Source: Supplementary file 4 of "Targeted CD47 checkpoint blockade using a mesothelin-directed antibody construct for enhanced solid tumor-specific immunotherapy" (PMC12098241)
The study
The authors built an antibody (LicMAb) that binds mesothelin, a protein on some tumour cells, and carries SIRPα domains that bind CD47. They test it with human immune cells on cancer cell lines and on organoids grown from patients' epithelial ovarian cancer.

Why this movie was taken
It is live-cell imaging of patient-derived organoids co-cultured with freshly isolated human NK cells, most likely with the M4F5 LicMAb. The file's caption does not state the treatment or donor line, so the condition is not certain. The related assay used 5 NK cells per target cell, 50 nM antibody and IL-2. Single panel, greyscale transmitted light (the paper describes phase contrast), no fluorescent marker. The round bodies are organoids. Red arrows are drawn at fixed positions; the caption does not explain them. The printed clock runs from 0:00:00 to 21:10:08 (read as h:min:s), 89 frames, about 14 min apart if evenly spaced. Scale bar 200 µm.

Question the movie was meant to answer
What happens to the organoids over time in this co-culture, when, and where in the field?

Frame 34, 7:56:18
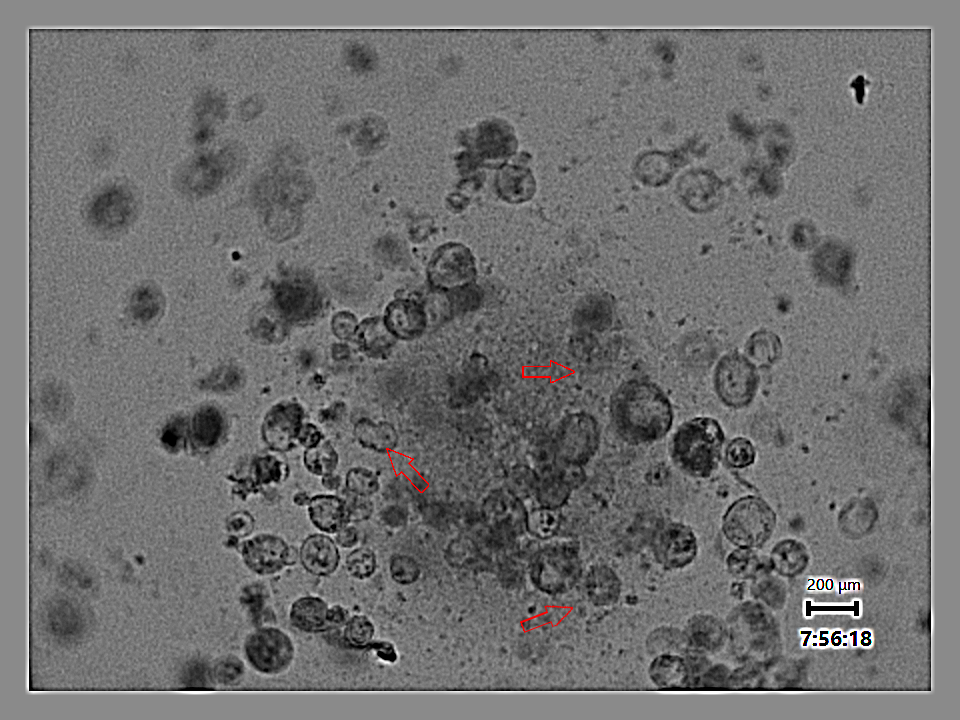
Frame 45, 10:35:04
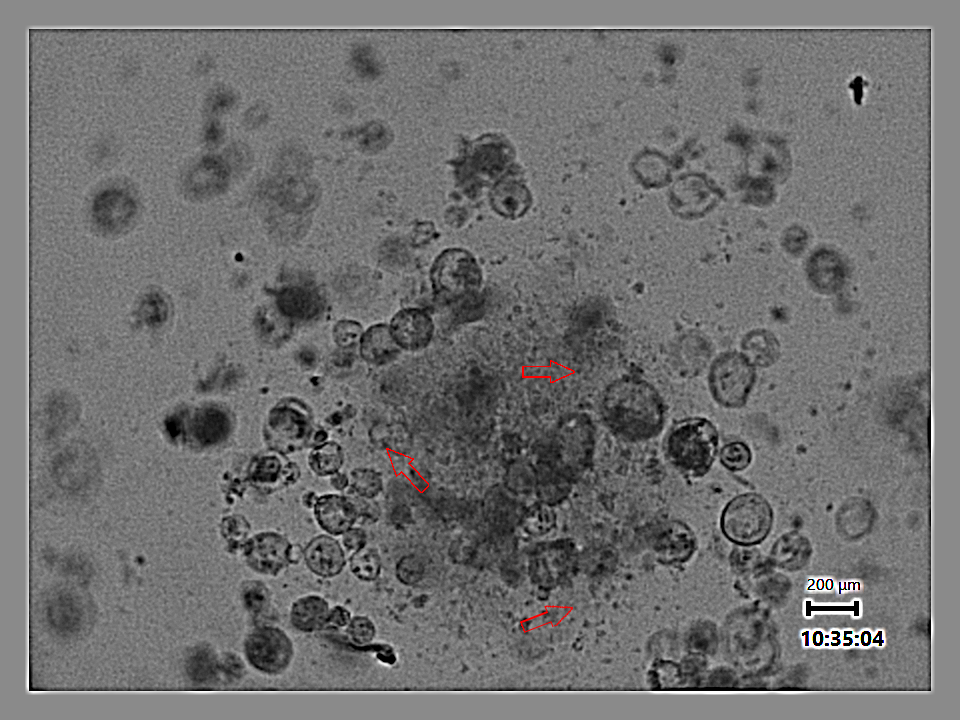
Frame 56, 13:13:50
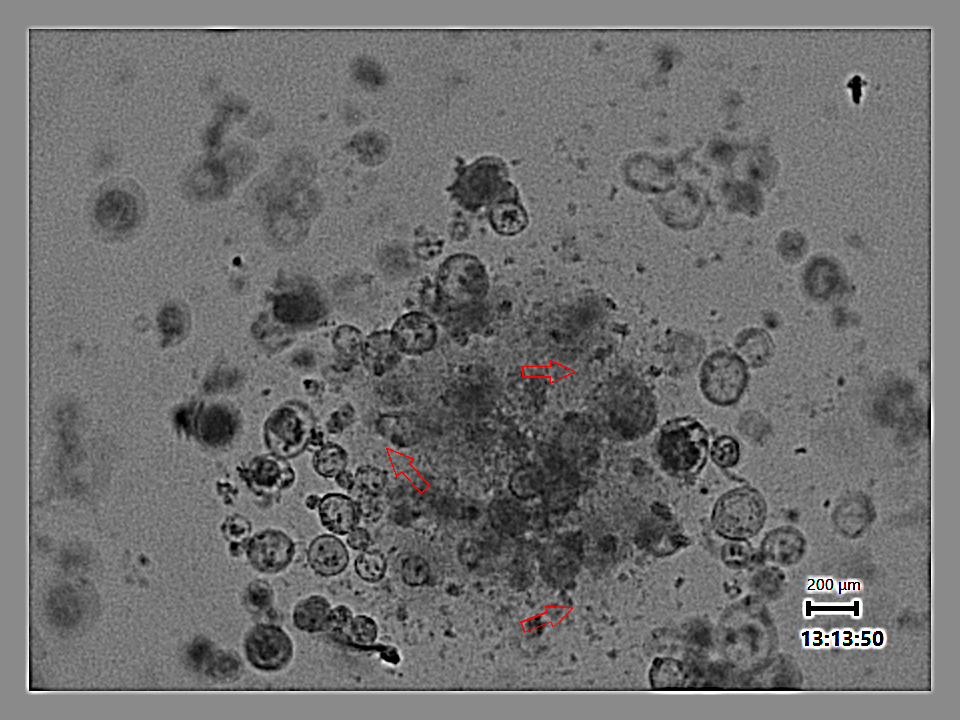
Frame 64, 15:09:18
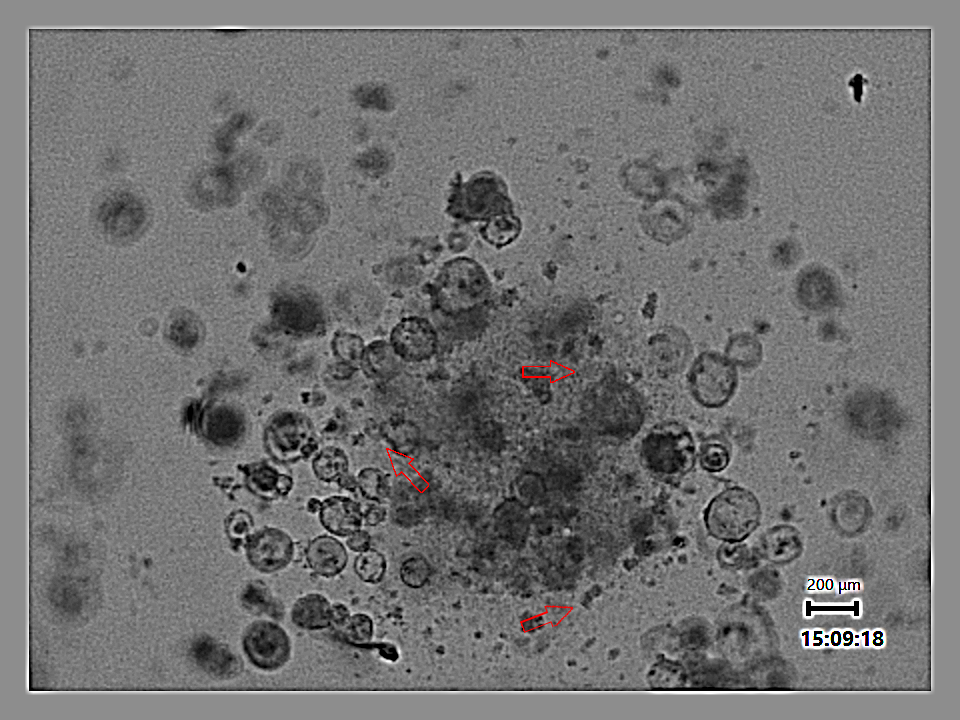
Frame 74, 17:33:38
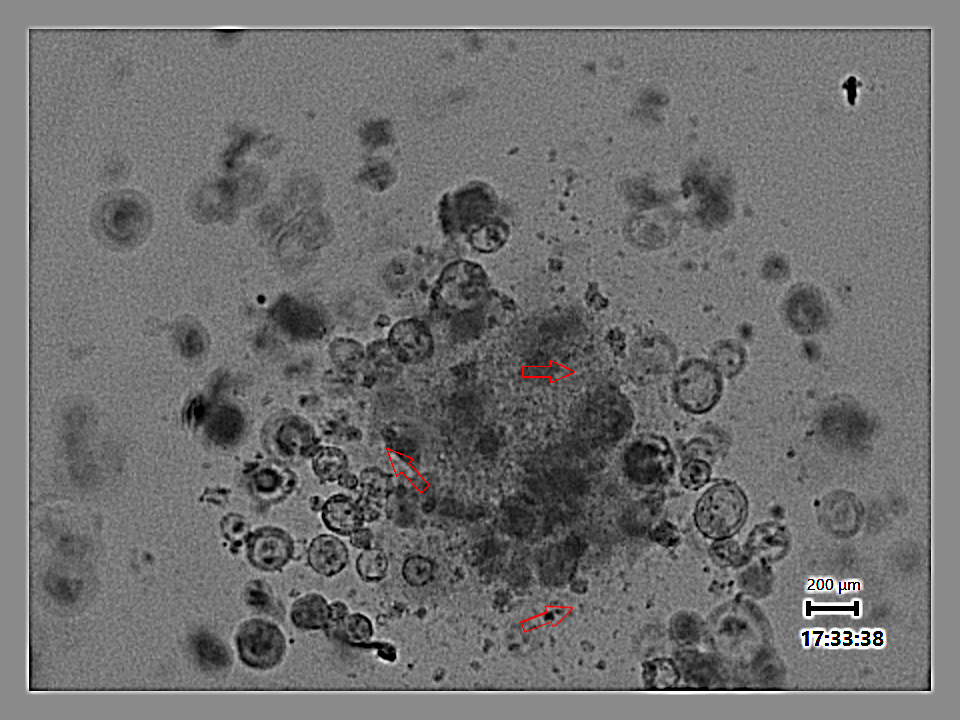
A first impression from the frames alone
Organoids converge on the broken-down centre over long range, unevenly and after a delay. Seen: organoids on several sides move inward from about 8 h, several hours after the central cluster loses its outlines. Far-right organoids outside the haze move as much as or more than nearer ones, while the lower left hardly moves. Whole-field drift would not converge. Inference: a shared matrix is contracting, slackening or being digested at the centre, with firmer anchorage at the lower left. NK cells or dying tumour cells might pull on or degrade the gel. If real, immune attack would mechanically bring surviving tumour structures into the killing zone. The background does not explain this.

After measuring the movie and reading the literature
Floating tumour organoids gather toward the central pile
In one movie, all 24 reliably tracked objects around a central cell-and-debris pile ended closer to it (typically 0.1 mm, up to 0.3 mm, mostly after about eight hours), but the organoids had been washed out of their gel beforehand, so settling or clumping is likelier than a contracting gel; the cause was not tested.

The question was whether organoids really move toward the broken-down centre, and whether a gel pulled or digested there is the reason. The deciding tests (organoid-only wells, isotype, labelled NK cells, beads) do not exist among the movies, so the cause is untested.

The movement is real in this movie. Specks across the field share one shift of about 12 px left and 8 px down, mostly after 16 h, which gives the plate's drift. With it removed, 24 of 24 strictly tracked objects end nearer the centre, by a median of about 107 µm and at most about 325 µm; without it, 22 of 24 do. Every object followed to the end gives 37 of 37, and shifting the assumed centre or shuffling displacements does not remove the effect. By 15.4 h, before most drift, 22 of 24 were already inward. The median stays flat for about six hours and rises from about eight, though a few objects start sooner. One far-right object moves more than twice as far as a nearer one; another moves little.

The lower left is nearly static until 15.4 h, as the reader said. Relative to the plate it later moves inward by 3 to 26 px, but this late gain mirrors the drift and locally rests on a single speck, so a permanent anchor is neither shown nor needed.

The gel explanation is not supported: organoids were washed out of matrix and resuspended in medium. Figure 6b has a central disc in NK-containing controls and none with organoids alone, so the haze is probably largely NK cells. A compact dark speck is carried inward too, and neighbours share no residual motion beyond a general contraction (correlation 0.07). I infer settling and clumping of loose bodies. Against my reading, gravity alone would not wait six hours, and neither well shape nor bottom slope is known.

Repetition is weak. In MOESM3, 17 of 22 (or 21 of 27) objects end inward, but the fitted centre is not on its pile. MOESM2 has four frames. Neither is labelled.

The paper reports disintegration, not movement. The nearest known result is satellite spheroids drifting to a central one in gel-free concave wells at 10-18 h (PMC10419262). Only the setting, patient organoids with NK cells, is left as new. The practical use is a caution: a growing dark centre may partly be gathering, not only killing.

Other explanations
NK-driven pulling (about 20%; overlaps with clumping). For: delay; compact core in the Fig. 6b LicMAb image against broad discs in controls. Against: objects outside the visible haze also move; no shared neighbour residual (0.07). Needs labelled NK cells, organoid-only wells and an actomyosin inhibitor: none available.

Contraction, slackening or digestion of a shared gel (about 8%). For: convergent field, R2 0.72; lower left almost static to 15.4 h, as weaker motion there would give. Against: the gel was removed; 22 px residuals without neighbour coherence. Residual matrix pieces are not excluded. Needs beads in the well: unavailable.

Fluid flow, tilt or thermal disturbance (about 10%). For: late phase overlaps plate drift after 16 h. Against: 22/24 were inward by 15.4 h, before most drift.

Stage drift or optical scale change as the whole cause (about 2%). Against: matched specks share one translation and do not converge; subtracting it leaves 24/24 inward.

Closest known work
Nearest: PMC10419262 (passages opened): satellite tumour spheroids drift toward and fuse with a central spheroid in gel-free concave wells at 10-18 h; driving force left open, some satellites stay apart. Same: delayed, partial inward drift. Differs: cell lines, no NK cells or killing. What remains new is only the setting: patient ovarian organoids with NK cells.
PMC12293796 (passages opened): cells aggregate and compact in round-bottom low-attachment wells, with NK cells added later; no organoid tracking in the passages read.
PMC10375290 (passages opened): antibody plus NK cells on pancreatic PDOs in 10% BME; NK cells migrate to organoids; no organoid convergence in the passages read.
PMC7669268 (passages opened): cytotoxic T cells swarm to tumouroids; the immune cells converge, not the tumour bodies.
PMC12520373 (passages opened): NK spheroid killing; nothing on displacement in the passages read.

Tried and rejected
First tracker jumped from the right-hand speck to an organoid; replaced by fixed-template tracking. The strict test dropped 13 tracks; looser cuts give 34/34 (<6 px) and 37/37, so selection did not make the result. The debris hair as fixed reference: not adopted, because specks across the field follow the arrow, though on the lower left late on only one does, and the hair's increments correlate only 0.55/0.30 with the arrow's. Velocity correlation falling with distance (0.82 to -0.15) was not used, since any convergent field gives it. Haze-area thresholding was swamped by background. The faint speck in MOESM3 matched poorly in some frames; its larger dark speck was used alone. The earlier draft's claim that the lower left was never immobile is narrowed: it is nearly static to 15.4 h.

